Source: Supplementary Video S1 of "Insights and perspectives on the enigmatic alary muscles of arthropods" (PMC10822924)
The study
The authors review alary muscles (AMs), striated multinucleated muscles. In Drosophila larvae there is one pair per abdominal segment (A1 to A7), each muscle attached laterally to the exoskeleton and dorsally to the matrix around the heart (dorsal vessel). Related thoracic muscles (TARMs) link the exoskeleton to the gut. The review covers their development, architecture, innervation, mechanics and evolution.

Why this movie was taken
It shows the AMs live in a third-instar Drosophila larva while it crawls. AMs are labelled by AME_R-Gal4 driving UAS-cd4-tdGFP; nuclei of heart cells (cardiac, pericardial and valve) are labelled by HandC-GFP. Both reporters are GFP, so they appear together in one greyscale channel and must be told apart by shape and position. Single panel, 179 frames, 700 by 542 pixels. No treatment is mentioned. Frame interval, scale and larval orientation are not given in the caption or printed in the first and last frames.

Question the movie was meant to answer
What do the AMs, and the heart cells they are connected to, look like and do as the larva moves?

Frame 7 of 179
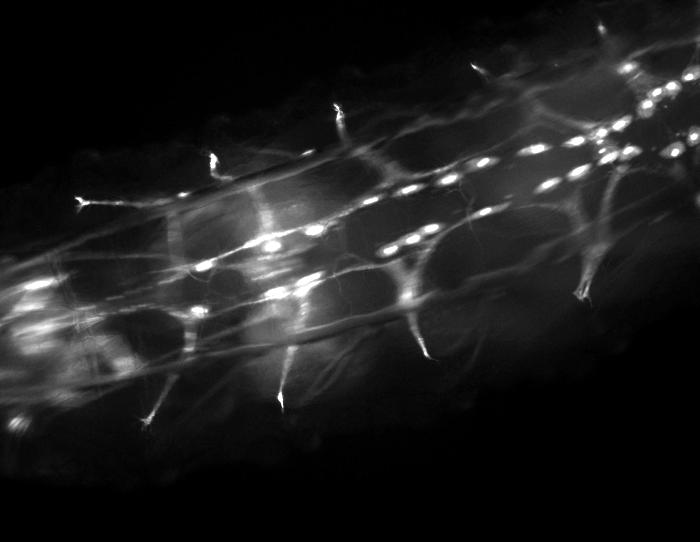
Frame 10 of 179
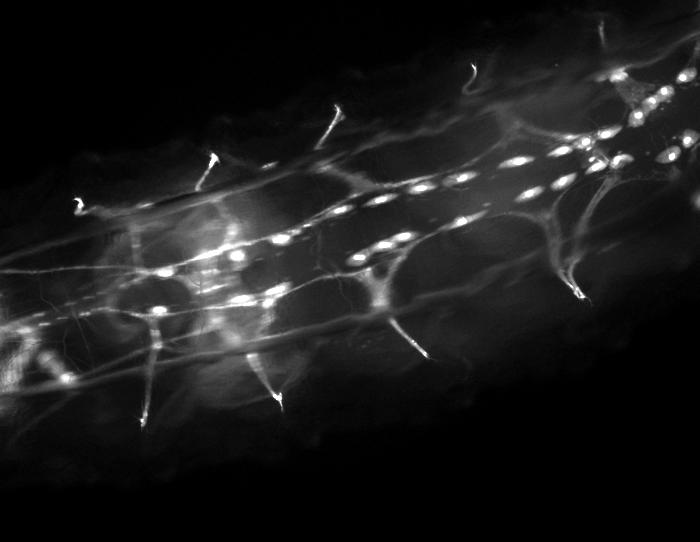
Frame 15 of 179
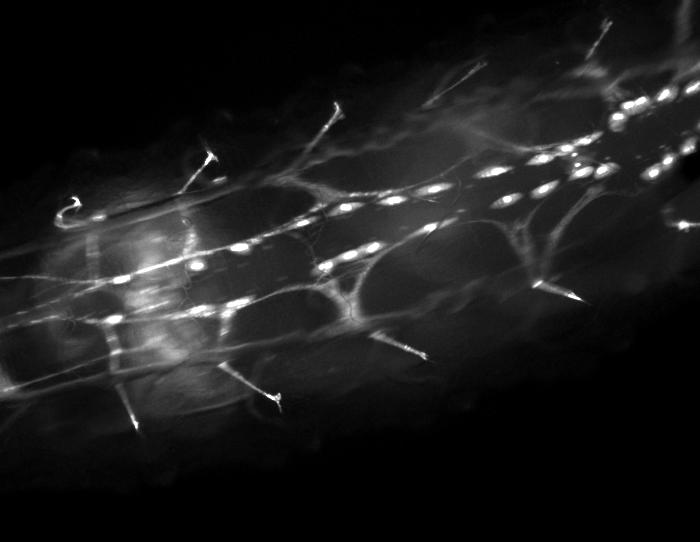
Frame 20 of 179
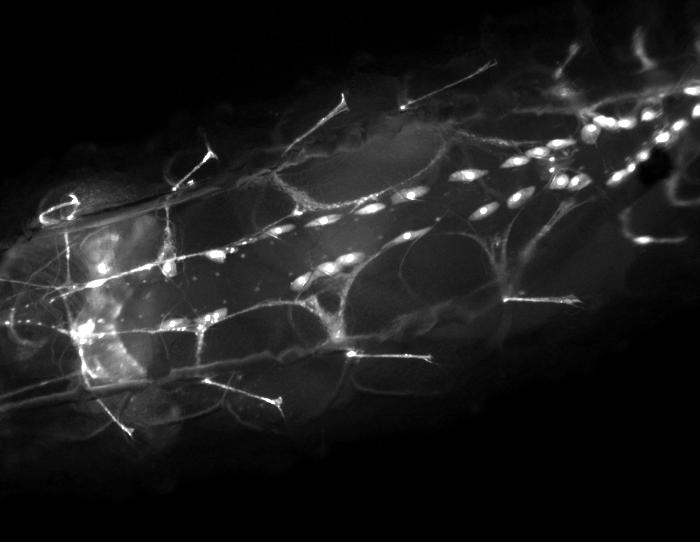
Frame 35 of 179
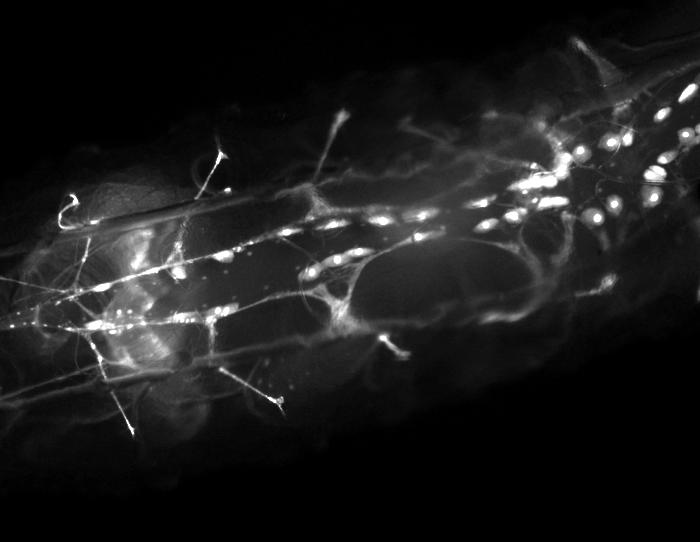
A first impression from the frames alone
An AM folds into a hairpin loop with roughly preserved contour length, then straightens: it has a slack regime. Seen: the arm is straight at 5-7, curls close to its anchor at 10-11, forms a hairpin at 15-16 and a near-closed loop at 20-26, opens at 31-43 and is straight by 46. By eye the path along the loop is similar to the earlier straight arm, and the fibre does not visibly thicken. Inference: the arm is in compression or slack for a long part of the stride, so AMs do not act as springs that are always stretched. The curl begins beside the anchor, suggesting the attachment holds the fibre's end direction. Established context: AMs are usually emphasised as extensible, spring-like connections; the large looping slack phase is not mentioned in the background. Body roll may make the wall-to-trachea distance look especially short on this flank.

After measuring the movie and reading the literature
A heart-suspending muscle folds into a hairpin during crawling
In one crawling fly larva, one of the muscles tethering its heart to the body wall first shortens while nearly straight and then, as the internal organs slide forward, folds into a hairpin without visibly shortening further, which suggests but does not prove that it goes slack.

When a Drosophila larva crawls, its gut slides forward ahead of the surrounding body wall (published). Alary muscles span that shear, tied to the cuticle at one end and passing the trachea to reach the heart. The first reader saw one arm fold into a hairpin and inferred a slack regime.

The fold is real. From frame 5 to 20 the anchor hardly moves while the junction with the trachea travels from x=192 to x=67 px. The arm stays continuous, kinks beside its anchor at 9-10, forms a hairpin and reopens at 41-47. A second dim strand partly closes the apparent loop.

The stated length preservation is only partly right. Contour falls from 115 to 72 px while the arm is nearly straight, then stays near 66 px (SD 2.7) as end distance ranges over 28-55 px. A two-regime law beats constant, linear and proportional ones. It also beat the linear law in all ten endpoint variants, but sometimes narrowly, and the break lies anywhere from 59 to 75 px. Signal per length roughly doubles, contrary to an unchanged fibre.

The evidence against broad slack is substantial. Tension, recoil, calcium and depth were not measured. While the fold forms (10-16) its apex advances at 0.48 of the junction's movement, as expected of a fold rolling along a strip held at one end. After frame 17 the ratio is 0.83, and 0.99 over 32-41. There the trachea may carry a hooked, partly taut arm, since these muscles loop around tracheal branches. Of three arms measured, only this one shows a constant-length hairpin. A neighbour bends briefly at 7-9 but its length varies from 59 to 73 px. A lower-flank arm shortens from 80 to 26 px projecting straight. Foreshortening could contribute to either.

So: one arm, one stride, one larva. Folding is seen; buckling while the fold forms is likely; slack throughout and generality to other alary muscles are not shown.

The review already says, citing this movie, that these muscles take multiple shapes and may be passively deformed each stride. None of its four figures shows crawling or folding measurements. A slack-and-coil cycle is published for dmd1 proprioceptors in crawling larvae. Bataille 2020 could not be opened and may describe folds. What remains new is modest: a measured length break in one arm. 3D tracing of several arms and laser cuts in both states would decide.

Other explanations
1) Arm hooked on and carried by a tracheal branch, partly taut (the review says AMs loop around main tracheal branches). For: apex ratio 0.83 in 17-41 and 0.99 in 32-41; anchor-to-apex limb within about 5 px of straight; other arms show a straight limb reversing at the trachea. Against: first kink beside the anchor, smooth U at 11-16, ratio 0.48. About 0.2 for 9-16, 0.5 for 17-43. 2) Foreshortening or body roll. For: single 2D view, medial part blurs at 7-10. Against: cannot alone turn a straight fibre into a hairpin. About 0.1 for the fold, 0.35 as a sizeable part of the apparent straight-phase shortening and of the lower arm's shortening. 3) Active contraction. Against: length about constant while folding; may contribute to the straight phase; untested. About 0.1 for the fold. 4) A different structure crossing the AM. Against: arm continuous from straight to hairpin and back. About 0.03. 5) Splices or saturation. Against: frame differences change smoothly, saturation on the arm 0-1%. About 0.01.

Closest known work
Nearest opened: PMC10822924 (source review): same movie; passive deformation into multiple shapes already stated. Left as new: the length-against-distance measurement with a break in one arm, and the half-speed apex while folding. PMC6624193 (passages opened): dmd1 proprioceptor dendrites in crawling larvae are 'slack and coiled', stretch, swing and re-coil; same kind of cycle, different structure, 3D imaging. PMC4959844 (passages opened): visceral piston, gut moves ahead of surrounding tissue; no AMs in the passages. PMC4068974 (passages opened): pulling forces from AMs in mutant embryos; no crawling slack in the passages. PMC7349286, PMC11168936: term search, no alary match. Bataille et al. 2020, cited for live imaging of AM deformability: not found in my searches, NOT opened, and could already describe the folds.

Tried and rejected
Constant L across the whole sequence: rejected (rms 15.8 px). Always-straight arm: rejected (rms 22.2 px). Bright spot as the arm's end: rejected, a separate dim strand joins it to the anchor. Template tracking of the anchor drifted against hand marks, so hand marks were used. Slack at exit from apex motion: not supported, ratio 0.99. Constant length in arm 2: not shown. A general slack phase in AMs: not supported by the lower-flank arm. Second stride of arm 1: not traceable, bunched and blurred at 74-84.

